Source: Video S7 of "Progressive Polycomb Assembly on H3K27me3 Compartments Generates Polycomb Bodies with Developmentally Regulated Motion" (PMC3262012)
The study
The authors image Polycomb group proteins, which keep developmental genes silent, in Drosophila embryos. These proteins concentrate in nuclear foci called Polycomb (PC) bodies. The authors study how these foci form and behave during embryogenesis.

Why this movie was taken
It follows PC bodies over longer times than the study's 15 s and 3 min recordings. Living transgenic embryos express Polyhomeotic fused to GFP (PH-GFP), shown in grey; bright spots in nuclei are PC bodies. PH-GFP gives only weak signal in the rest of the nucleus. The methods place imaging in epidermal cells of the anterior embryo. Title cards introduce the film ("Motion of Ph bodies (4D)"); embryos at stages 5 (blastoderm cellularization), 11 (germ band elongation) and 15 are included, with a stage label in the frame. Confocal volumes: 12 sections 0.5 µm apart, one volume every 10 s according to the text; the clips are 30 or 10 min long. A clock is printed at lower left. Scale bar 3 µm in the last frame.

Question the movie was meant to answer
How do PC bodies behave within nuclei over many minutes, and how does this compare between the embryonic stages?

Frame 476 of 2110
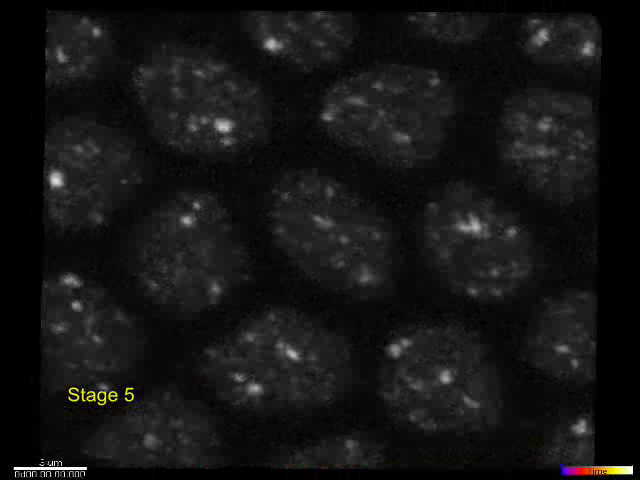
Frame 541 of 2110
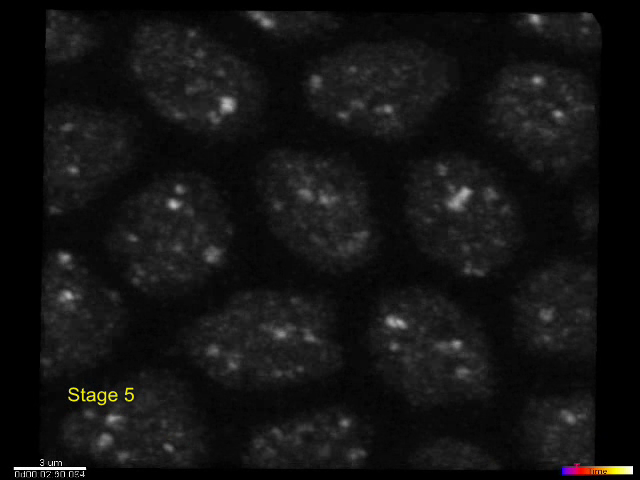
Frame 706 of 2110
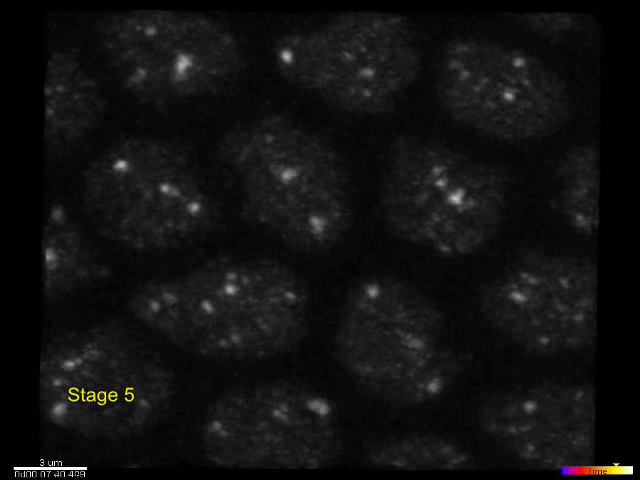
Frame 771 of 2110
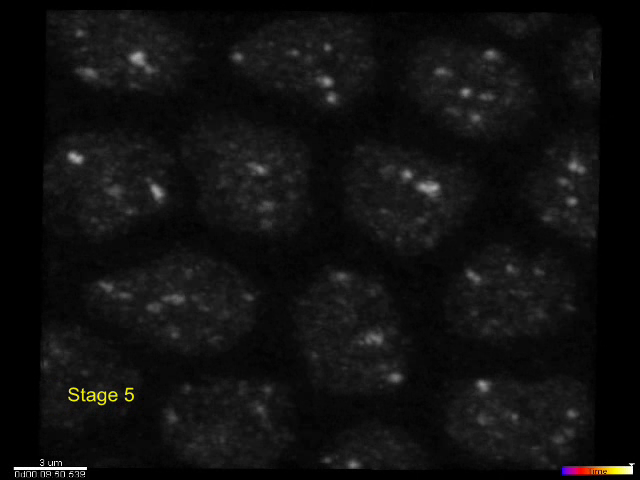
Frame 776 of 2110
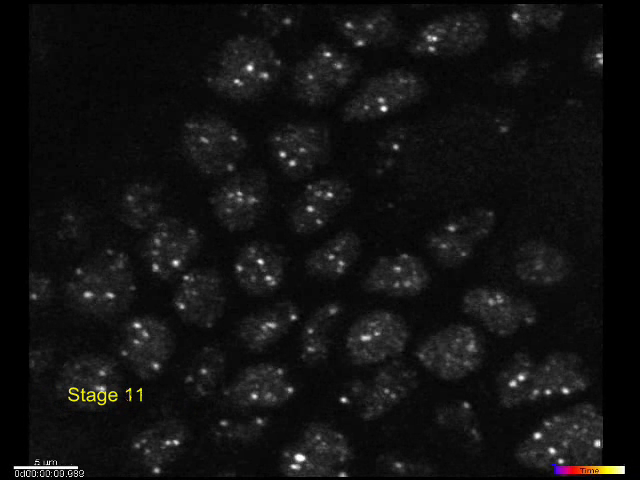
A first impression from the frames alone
PC-body mobility falls step by step from blastoderm to stage 15 while reversible clustering continues. Bodies persist in interphase at every stage. Relative displacements of neighbouring bodies, as measured in the notes, have medians of about 0.4, 0.3 and 0.2 µm per 10 s at stages 5, 11 and 15. Comparing neighbours removes shared tissue drift. Clusters still open and close at each stage, so constraint seems to increase without locking loci together. Inference: silenced chromatin becomes more tightly tethered. Nuclear size and shape, body brightness and contrast also change with stage and could contribute: stage 15 nuclei are smaller or flatter and their bodies dimmer.

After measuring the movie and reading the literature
Polycomb spots move less as embryos develop
In living fly embryos, clusters of gene-silencing Polycomb protein move less relative to one another by stage 15 than at the blastoderm, which the movie shows clearly and which is already a headline result of the source paper.

What cannot be tested here comes first. Whether Polycomb itself tethers the chromatin needs a non-Polycomb locus, PRC1 loss and 3D stacks from several embryos; none is available. There is one close-up clip per stage per marker.

Polycomb bodies mark silenced genes, so how far neighbours wander apart reports how freely that chromatin moves. In the close-up PH-GFP clips the vector between neighbours changes by a median of 0.37, 0.30 and 0.21 µm per 10 s at stages 5, 11 and 15. By nucleus, 12 of 12 stage-15 tracks lie below the stage-5 median and 11 of 12 below the stage-11 median; 22 of 29 stage-11 tracks lie below the stage-5 median. PC-GFP in Video S6 agrees: 13 of 13, 10 of 13 and 21 of 21. Added noise on a frozen frame gives at most 0.04 µm and dimming does not slow the early stages; correlation widths, which need no linking, keep the order.

The step between stages 5 and 11 is the weak part. In this movie it loses significance with scalar distance (18 of 29, p=0.18), reverses at long lags, and correlation peaks fall faster at stage 11. In S6 the 11 to 15 step is the one that weakens (scalar p=0.20). Only the overall fall from 5 to 15 is firm by every count.

Tighter tethering of silenced chromatin is inferred. The paper shows bulk H2Av chromatin also slowing by stage 15, though its stages 5 and 11 barely differ and reverse at 10 s in Fig S7. Nuclei shrink too: divided by the root of nuclear area, S6 gives 0.096, 0.096, 0.076, so size could explain the first step there; the paper argues mobility falls more than volume. General loss of chromatin mobility fits best.

The result is already in the source paper: title, abstract, Figs 6A, 7 and S6, with the same pair measure. The nearest other opened paper is PMC5473868, a decline in C. elegans embryos after size normalisation.

One phrase departs from the paper, which says association and dissociation were 'not observed during later development'. One stage-15 nucleus seems to go compact, double, compact, double, but counts are one or two per clip and depth overlap would look identical. That is a lead only. Overall: a sound observation, already published.

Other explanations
1. Nuclear size alone (about 0.25). For: S6 medians divided by the square root of my nuclear areas give 0.096/0.096/0.076, so the first step vanishes. Against: a stage-15 residual remains; with the paper's areas (23/16/14 µm²) and my S7 medians it is 0.078/0.074/0.056 (my arithmetic); the authors say mobility falls more than nuclear volume. My areas are rough (S7 stage 11: six outlines; S7 re-segmentation failed at stages 11 and 15).
2. Polycomb-specific tethering (about 0.15). For: intense bodies move less than weak ones (Fig S8; correlations not significant at stage 5); PC residence in bodies rises from stage 5 to 11 (Fig 2D); the 5 to 11 slowdown is clearer in PC bodies than in H2Av (Fig 7K-L). Against: H2Av also slows by stage 15, and intense H2Av domains also move less.
3. Noise, brightness or tracking artefact (about 0.05). Against: static and dimmed controls, link-free widths. For: long-lag reversal and the wide-radius mean-square result show linking limits.
4. Nuclear rotation (about 0.1 for the 5 to 11 step in S7, where scalar distance loses significance; under 0.05 for 5 to 15, where 12 of 12 hold in scalar distance).
5. Flattening or viewing angle changing the projection: cannot be tested here.

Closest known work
PMC3262012 (opened): the source paper; same organism, fusion proteins, stages, pair-distance measure and conclusion. Left over as new: at most apparent opening and closing at stage 15, which the paper says was not observed.
PMC5473868 (opened, passages): C. elegans embryos, lacO loci; mobility falls from the 2-cell to 48-cell stage, still after dividing by squared nuclear radius. Same kind of decline; other animal, non-Polycomb locus.
PMC5681785 (opened, passages): Drosophila wing; cites earlier work that Polycomb bodies and heterochromatin become more constrained as cells exit the cycle; the passages read give no motion series.
PMC3630138 (search listing only, not opened): live imaging of repressed genes co-localising in Polycomb bodies.

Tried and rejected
Noise or dimming as cause: rejected by frozen-frame and dimmed-clip controls. Linking radius as cause of the order of medians: rejected. Long-lag pair tracking: few surviving pairs, and stage 11 exceeds stage 5 at 6 and 12 volumes, so it does not support a step there. First S6 stage-15 value (0.273 µm) was wrong: that clip's bar is 2 µm; corrected to 0.223. Automatic cluster counts: too few. Second S7 nuclear outline failed at stages 11 and 15. S8: no scale, not measured.

